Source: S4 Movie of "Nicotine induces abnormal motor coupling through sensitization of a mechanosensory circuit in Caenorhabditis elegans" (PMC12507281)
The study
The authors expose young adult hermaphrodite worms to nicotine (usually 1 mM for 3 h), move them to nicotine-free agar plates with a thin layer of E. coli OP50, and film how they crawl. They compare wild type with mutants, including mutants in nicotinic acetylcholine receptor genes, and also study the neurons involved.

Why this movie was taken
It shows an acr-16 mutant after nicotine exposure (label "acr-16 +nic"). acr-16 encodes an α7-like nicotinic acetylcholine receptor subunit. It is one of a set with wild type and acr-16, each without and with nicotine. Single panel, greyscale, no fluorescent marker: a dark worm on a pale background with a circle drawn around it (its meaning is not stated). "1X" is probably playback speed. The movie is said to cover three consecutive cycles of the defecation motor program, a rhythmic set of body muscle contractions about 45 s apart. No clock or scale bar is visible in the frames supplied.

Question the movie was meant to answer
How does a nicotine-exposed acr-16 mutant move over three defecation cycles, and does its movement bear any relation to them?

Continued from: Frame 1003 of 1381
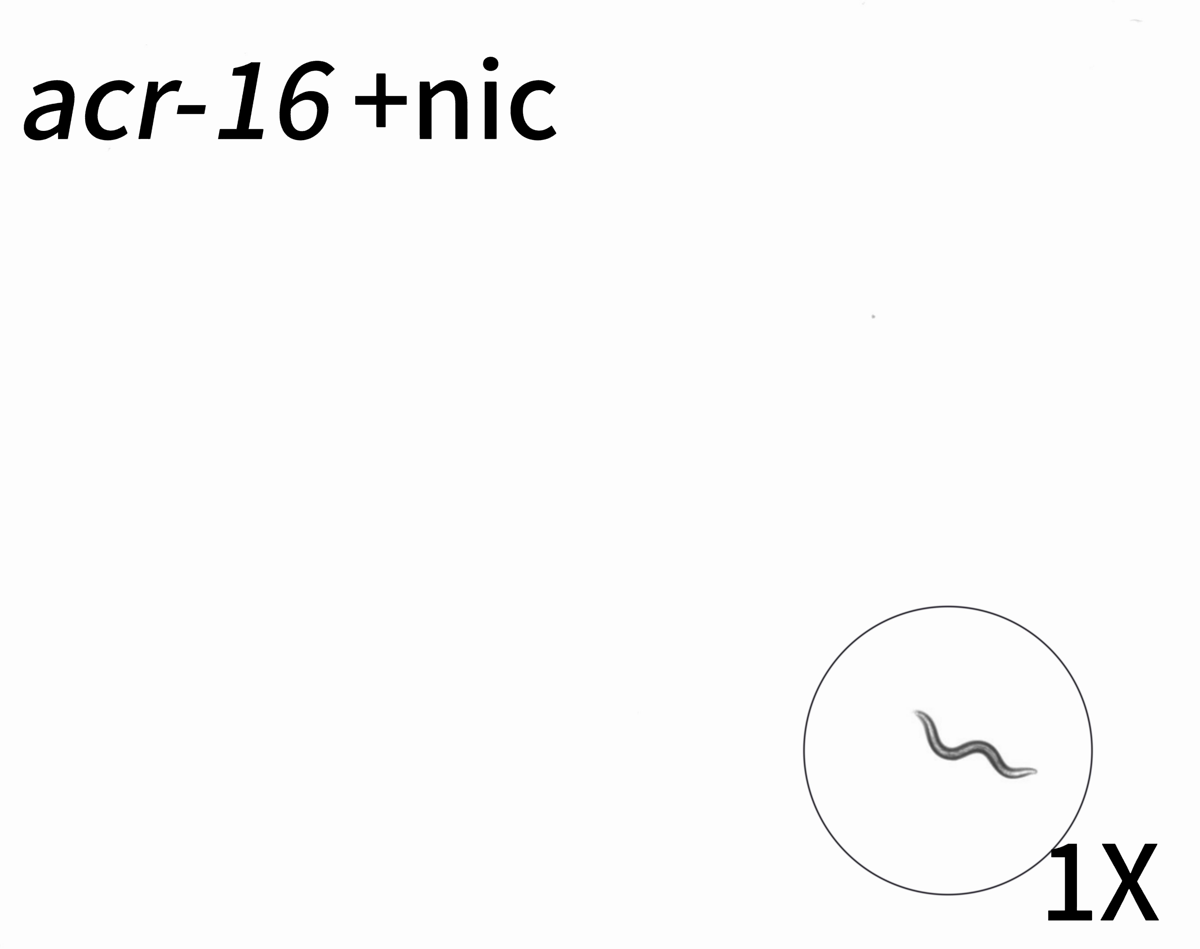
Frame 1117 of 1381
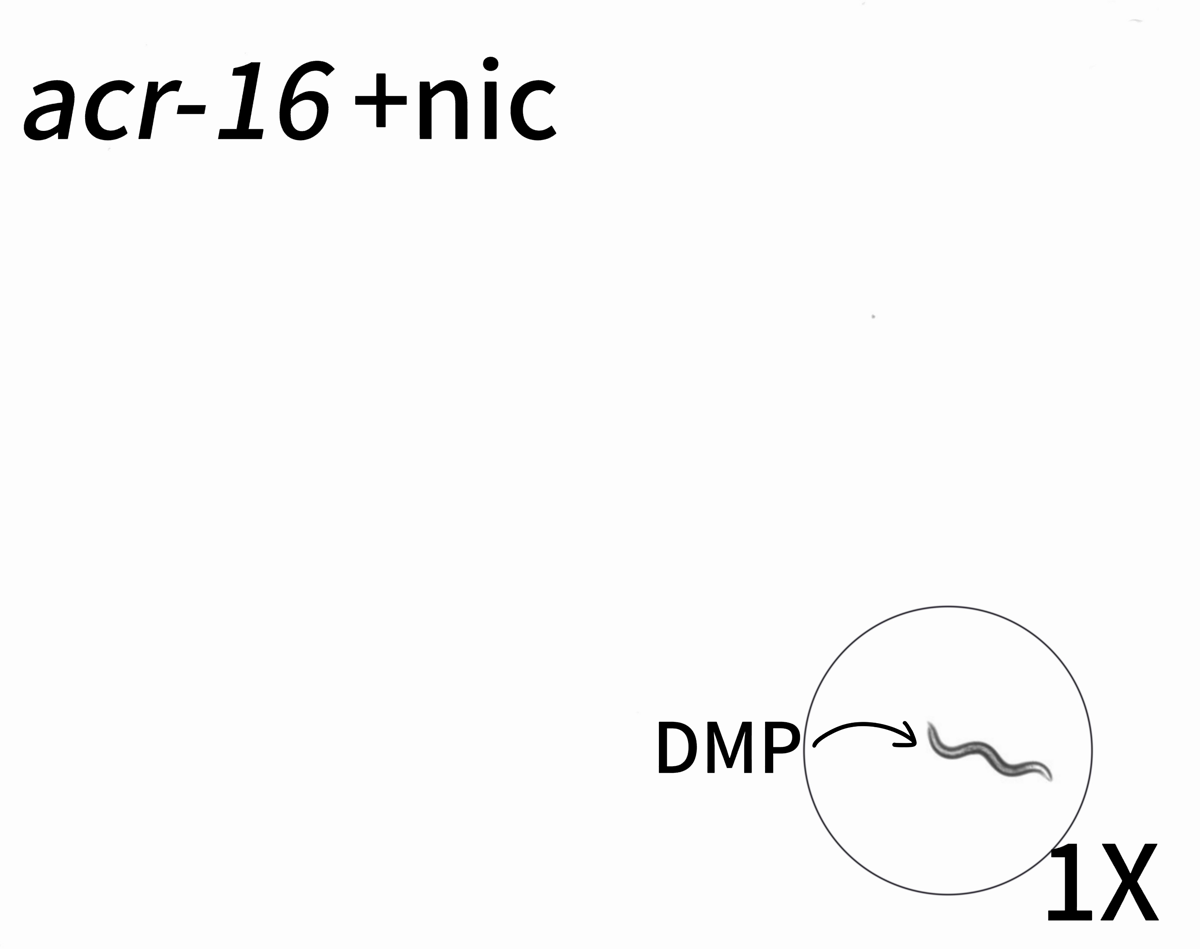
The mutant has almost stopped making headway by its third marked DMP. It advances only about 0.1 body lengths in 3.8 s, a mean near 0.03 body lengths per second, about a fifth of the pace during the long run. Movement stalls for about 2 s partway through: the tail and mid-body hold still while the head keeps swinging from side to side, and no real reversal occurs. Head and neck muscles are therefore active while forward drive along the body has probably fallen.

The slowing had begun in the last seconds of the run, before the DMP mark and before any posterior shortening, so the contraction did not cause it. The body is, if anything, slightly longer than before. A modulator shared with the gut clock could act ahead of the contraction, and in other work a locomotion pattern starts about 10 s before it (PMC4657007); a chance pause fits too, because the worm approached the first DMP fast and the second at moderate speed.

The second and third marks are about 62 s apart, against 58 s before. The gut clock is therefore fairly regular although the worm crawled differently in the two cycles.

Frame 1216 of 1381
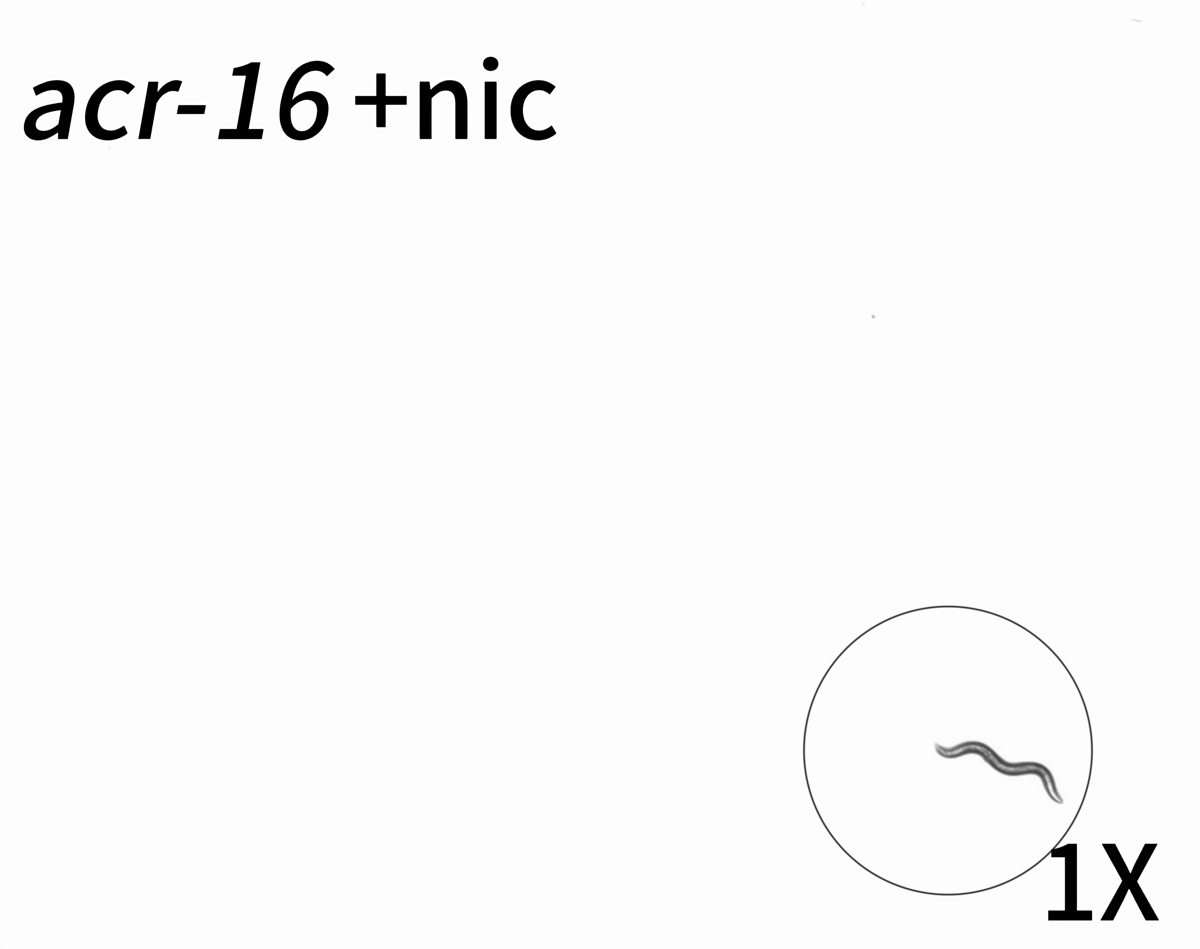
The third DMP brings the clearest posterior contraction so far, and the mutant stays nearly in place while it happens. Within about 1 s of the mark the body shortens by about 7%; the tail is drawn toward the mid-body, thickens and turns blunt, then slims again before the label goes. Rear muscles on both sides have probably contracted together, as expected when protons leave the intestine. Part of the tail's advance is therefore shortening, not crawling.

The mid-body is almost stationary about 1.5 s after the mark, and then forward crawling slowly returns at about 0.05 body lengths per second. The mean over the labelled 3.3 s is 0.03, a net advance of about 0.1 body lengths. The head swings into a deeper bend, so head muscles keep working through the program.

No backing follows the contraction, as at the first two DMPs. Each contraction has now coincided with a brief dip in forward speed, but speed on arrival differed about five-fold, and here the worm was already slow. The defecation step thus seems to slow crawling for a second or two without reversing it, while the slower changes in speed need another explanation.

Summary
The worm crawls by propagating alternating body bends from head to tail, using motor neurons and the muscle receptors that remain without ACR-16. Separately, an intestinal calcium pacemaker, known from other work, times defecation. The movie mixes two playback speeds: each DMP is shown for about 10 s in real time and two-fold magnification, and the rest runs ten times faster. Taking playback as 30 frames per second, it covers about 193 s, and the DMP marks (frames 235, 664 and 1117) are about 58 and 62 s apart.

At each mark the tail blunts and the body shortens, by about 4–5%, 2–4% and 7%, then begins to relax within 2–4 s; expulsion cannot be seen. In real time the mutant moves forward almost throughout. Its mean speed, in body lengths per second, was 0.12 before the first window, 0.09 and 0.14 between windows, and 0.09 after the last. It reached the three DMPs at about 0.15, 0.085 and 0.03. The apparent mid-cycle bursts come mostly from the accelerated playback.

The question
The nicotine-exposed *acr-16* mutant crawls forward through all three defecation cycles. Forward speed dips for a second or two during each contraction (0.19 to 0.11, 0.10 to 0.02, and 0.05 to about zero), and no reversal or surge follows. Slower changes in speed follow no repeated pattern: the first full cycle alternated fast and slow bouts with turns, whereas the second was one long run that slowed just before its DMP.

The companion movies give a striking contrast, although each shows one animal. Wild type after nicotine switched from forward to backward crawling after all three DMPs. Wild type without nicotine and the mutant without nicotine slowed at DMPs but showed no comparable sustained reversal in the magnified views. This suggests that nicotine strengthens a DMP-linked switch to backward movement and that the switch needs ACR-16, but three cycles from one worm per condition cannot establish it.

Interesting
1. The missing reversal is specific to direction: the mutant still contracts and still slows. ACR-16 could act in backward command neurons, in motor neurons or in muscle. Confidence is moderate for the contrast, low for its site. Score reversals aligned to posterior contraction in many worms, restore *acr-16* in muscle or neurons separately, and image AVA and AVB calcium.

2. DMP intervals were about 44 and 49 s in wild type after nicotine, 71 and 75 s in wild type without it, and 58–62 s in the mutant in both conditions. Nicotine may speed the gut clock through ACR-16, or these worms may simply differ. Confidence is low. Time many cycles per worm and image intestinal calcium with and without nicotine.

3. Posterior shortening averaged about 4–5% here and about 8% in nicotine-exposed wild type. A weaker contraction might send less feedback to the reversal circuit, or both could follow from lower muscle excitation. Confidence is low, because depth also varied between cycles in other worms. Measure contraction depth and reversal probability cycle by cycle, and repeat in *pbo-4* or *pbo-5* mutants, which lack the proton signal.

